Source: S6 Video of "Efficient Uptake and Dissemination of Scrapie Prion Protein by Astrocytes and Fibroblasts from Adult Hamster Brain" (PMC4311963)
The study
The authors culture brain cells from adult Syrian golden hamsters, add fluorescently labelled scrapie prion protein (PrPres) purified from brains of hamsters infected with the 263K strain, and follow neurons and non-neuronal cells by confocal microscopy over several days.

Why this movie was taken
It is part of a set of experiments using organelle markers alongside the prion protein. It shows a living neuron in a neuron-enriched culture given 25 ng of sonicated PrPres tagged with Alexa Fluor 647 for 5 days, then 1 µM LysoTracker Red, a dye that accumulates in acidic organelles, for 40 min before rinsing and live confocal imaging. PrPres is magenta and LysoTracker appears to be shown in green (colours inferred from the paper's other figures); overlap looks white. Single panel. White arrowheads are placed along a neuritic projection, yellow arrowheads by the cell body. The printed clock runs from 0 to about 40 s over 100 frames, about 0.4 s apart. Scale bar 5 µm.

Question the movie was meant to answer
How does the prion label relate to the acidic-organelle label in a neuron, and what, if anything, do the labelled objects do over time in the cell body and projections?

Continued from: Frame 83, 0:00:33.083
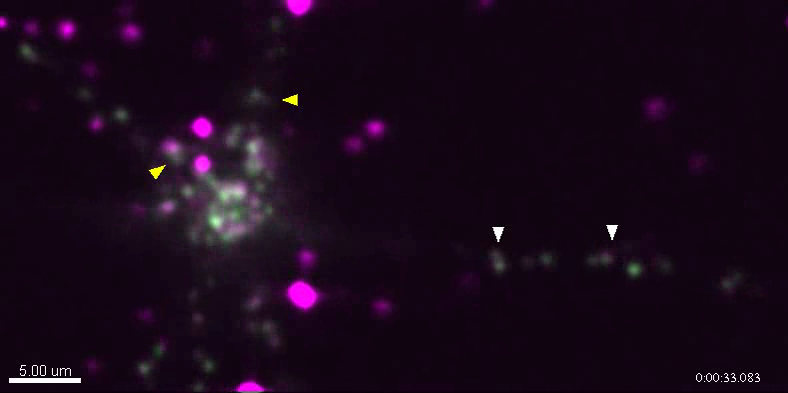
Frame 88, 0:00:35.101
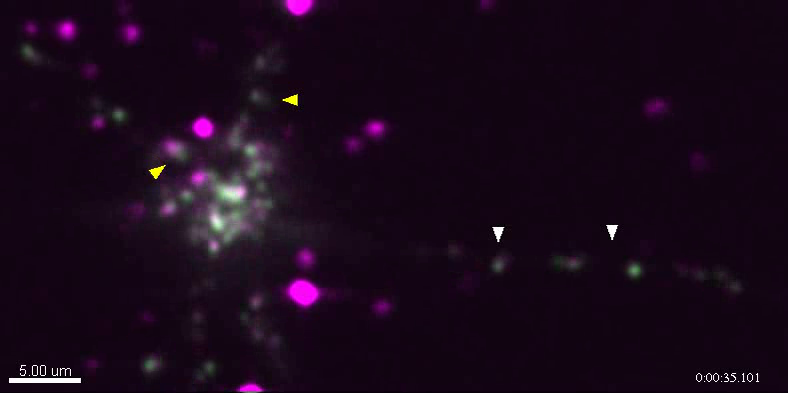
The neuron draws the small prion-rich object at the soma edge about 1 µm farther into the vesicle cluster. It stays bright at first, then abruptly dims and stretches toward the faint acidic strand before moving on as a weaker spot. Membrane pulling or endosomal transport into a deeper plane could explain this; transfer of material into the strand is possible, but no clear second prion product appears, so dimming is not evidence of degradation. Separately, a small prion-rich spot emerges at the far edge of the cluster and moves about 0.7 µm outward.

At the inner arrowhead, a faint vesicle leaves the parked organelle and runs about 3 µm toward the soma, near 2 µm/s at first, then slower. A double-labelled organelle near the outer arrowhead moves inward about 2 µm, while another beyond it travels outward. The distal pair separates again.

In the outer patch below the soma, two vesicles merge into one spot and remain together, so docking or fusion stays open. The spot in the left process has left the field.

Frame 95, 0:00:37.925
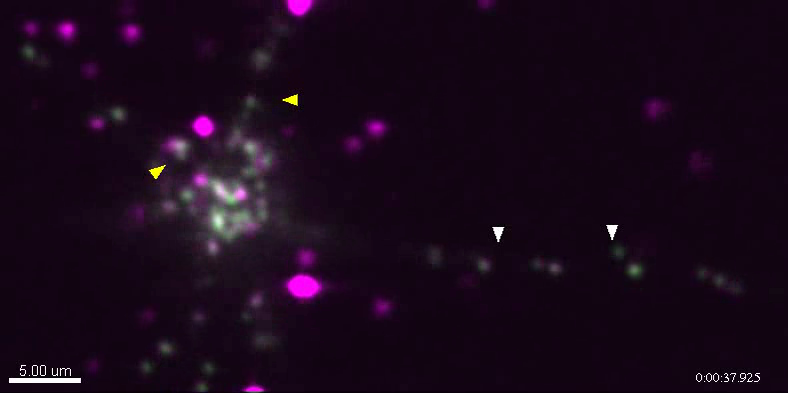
The neuron releases an organelle that looked anchored. The double-labelled organelle parked at the inner white arrowhead since the start begins, at about 35.5 s, to creep about 1 µm toward the soma, gradually reaching roughly 0.5 µm/s, so it was paused or reversibly tethered. The prion-bearing pair behind it advances about 1.3 µm the same way, but the LysoTracker-rich organelle near the outer arrowhead does not move, so bulk movement of the neurite is unlikely. Two weakly labelled acidic vesicles leave that pair one after the other and run 2 to 3 µm outward at about 1.5 µm/s, the second catching the first near the outer parked organelle, where their signals merge.

In the outer patch below the soma, the merged spot splits, one part moving about 1.4 µm toward the soma. The earlier union now looks like docking or overlap, though fission after fusion is possible.

In the soma, a mixed bar resolves into a prion-rich spot and an elongated, LysoTracker-rich organelle that still touches it. The object drawn into the cluster now stays put, its brightness fluctuating, which supports focus changes over lost prion material.

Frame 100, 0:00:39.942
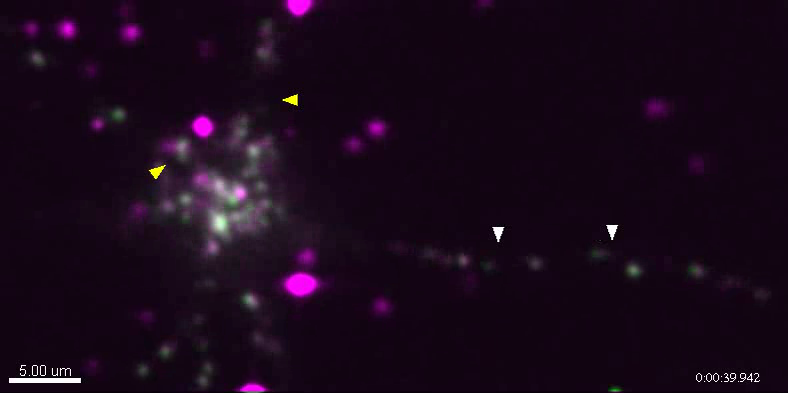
The neuron keeps the newly released double-labelled organelle moving: it continues about 1.3 µm toward the soma at about 0.65 µm/s, confirming that its long stop was reversible. The mainly acidic member of the pair behind it runs inward about 3.4 µm, passing the inner arrowhead at roughly 1.7 µm/s, while its prion-bearing companion covers only 1.4 µm, so they were not one organelle. At the outer arrowhead, a LysoTracker-rich vesicle first edges outward, then reverses and travels about 1.5 µm inward, away from its still-parked neighbour. Beyond it, one vesicle moves outward nearly 2 µm as two others converge, outcome unresolved.

The somatic vesicles mostly jostle, and the largest PrPres-only object merely jitters.

Over 40 s, the neuron has carried prion label in acidic organelles both ways along its neurite, probably by opposing motors, plus some prion-rich cargo lacking LysoTracker. When their short runs are joined across pauses and meetings, single prion-bearing organelles seem to have covered 10 µm or more. No encounter clearly proves fusion, and nothing here shows prion replication, degradation or transfer to another cell.

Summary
Five days after taking up PrPres, this neuron holds much of the label in LysoTracker-positive endolysosomes, and it moves these organelles one at a time. From 0 s a perinuclear cluster contains vesicles with unequal prion loads, and double-labelled organelles also occupy the neurites. By 2.8 s they run in both directions in bursts of 1 to 3 µm at about 0.5 to 2 µm/s, with pauses and reversals. Joined through their meetings, these bursts make long journeys: about 19 µm toward the soma in the first 17 s, 12 µm outward from 5 to 20 s, and 12 µm inward from 28 to 40 s. Dynein and kinesin on microtubules probably drive them, though neither is labelled. Organelles repeatedly meet and separate, as between the white arrowheads at 8 to 14 s. A LysoTracker-rich organelle near the outer arrowhead stays parked for all 40 s, whereas the one at the inner arrowhead starts toward the soma at about 35.5 s. Somatic vesicles mostly jostle, with occasional short moves. A bright prion-rich spot lacking evident LysoTracker rests in the left process until about 12 s, moves 3 µm inward by 16 s, rests about 10 s, then runs 6 µm outward and leaves the field near 33 s.

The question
The movie answers this partly. Association with acidic organelles is clear but incomplete: many somatic and neuritic vesicles carry both labels (0, 9.683 and 39.942 s), others are mainly LysoTracker, and the brightest PrPres objects lack evident LysoTracker. Motion is answered clearly: double-labelled organelles travel both ways along the projection (2.8, 9.683, 13.7 and 39.942 s) while those in the soma mostly stay local. In moving organelles PrPres trails LysoTracker slightly in either direction, which fits channels recorded in turn, so small splits during runs are not evidence of sorting. A single confocal plane cannot prove that label is inside an organelle, because closely apposed vesicles also overlap, and identity through a meeting is inferred from continued direction. The movie cannot show infectivity, fusion, degradation, replication or transfer between cells, and one neuron gives no measure of how common this is.

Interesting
1. The neuron mobilises a bright prion-rich spot lacking evident LysoTracker along the left process (12 to 33 s) after it had looked inert. It could be a weakly acidic endosome, or a surface aggregate coupled to transport. I am confident it moves, moderately that it is intracellular. Rab5/Rab7 markers, a pH sensor and surface quenching would test this.

2. The organelle at the inner arrowhead leaves after about 35 s of near-standstill, while its outer neighbour, which sits beside the main line of traffic, stays. Reversible tethering or balanced motors could explain this; in hippocampal dendrites, lysosomes stall at actin patches, with myosin Va as a tether [PMC6669925]. The release is clear, although nearby traffic makes identity over the whole movie less certain; the mechanism is a guess. Imaging with microtubule, actin and ER markers, plus dynein inhibition, would help.

3. Organelles with different prion loads meet and part while often keeping distinct labels, so contents may rarely mix within seconds. My confidence is moderate, since passing can mimic contact. Super-resolution imaging and a content-mixing assay with two separately loaded tracers would separate passing, brief docking and fusion.

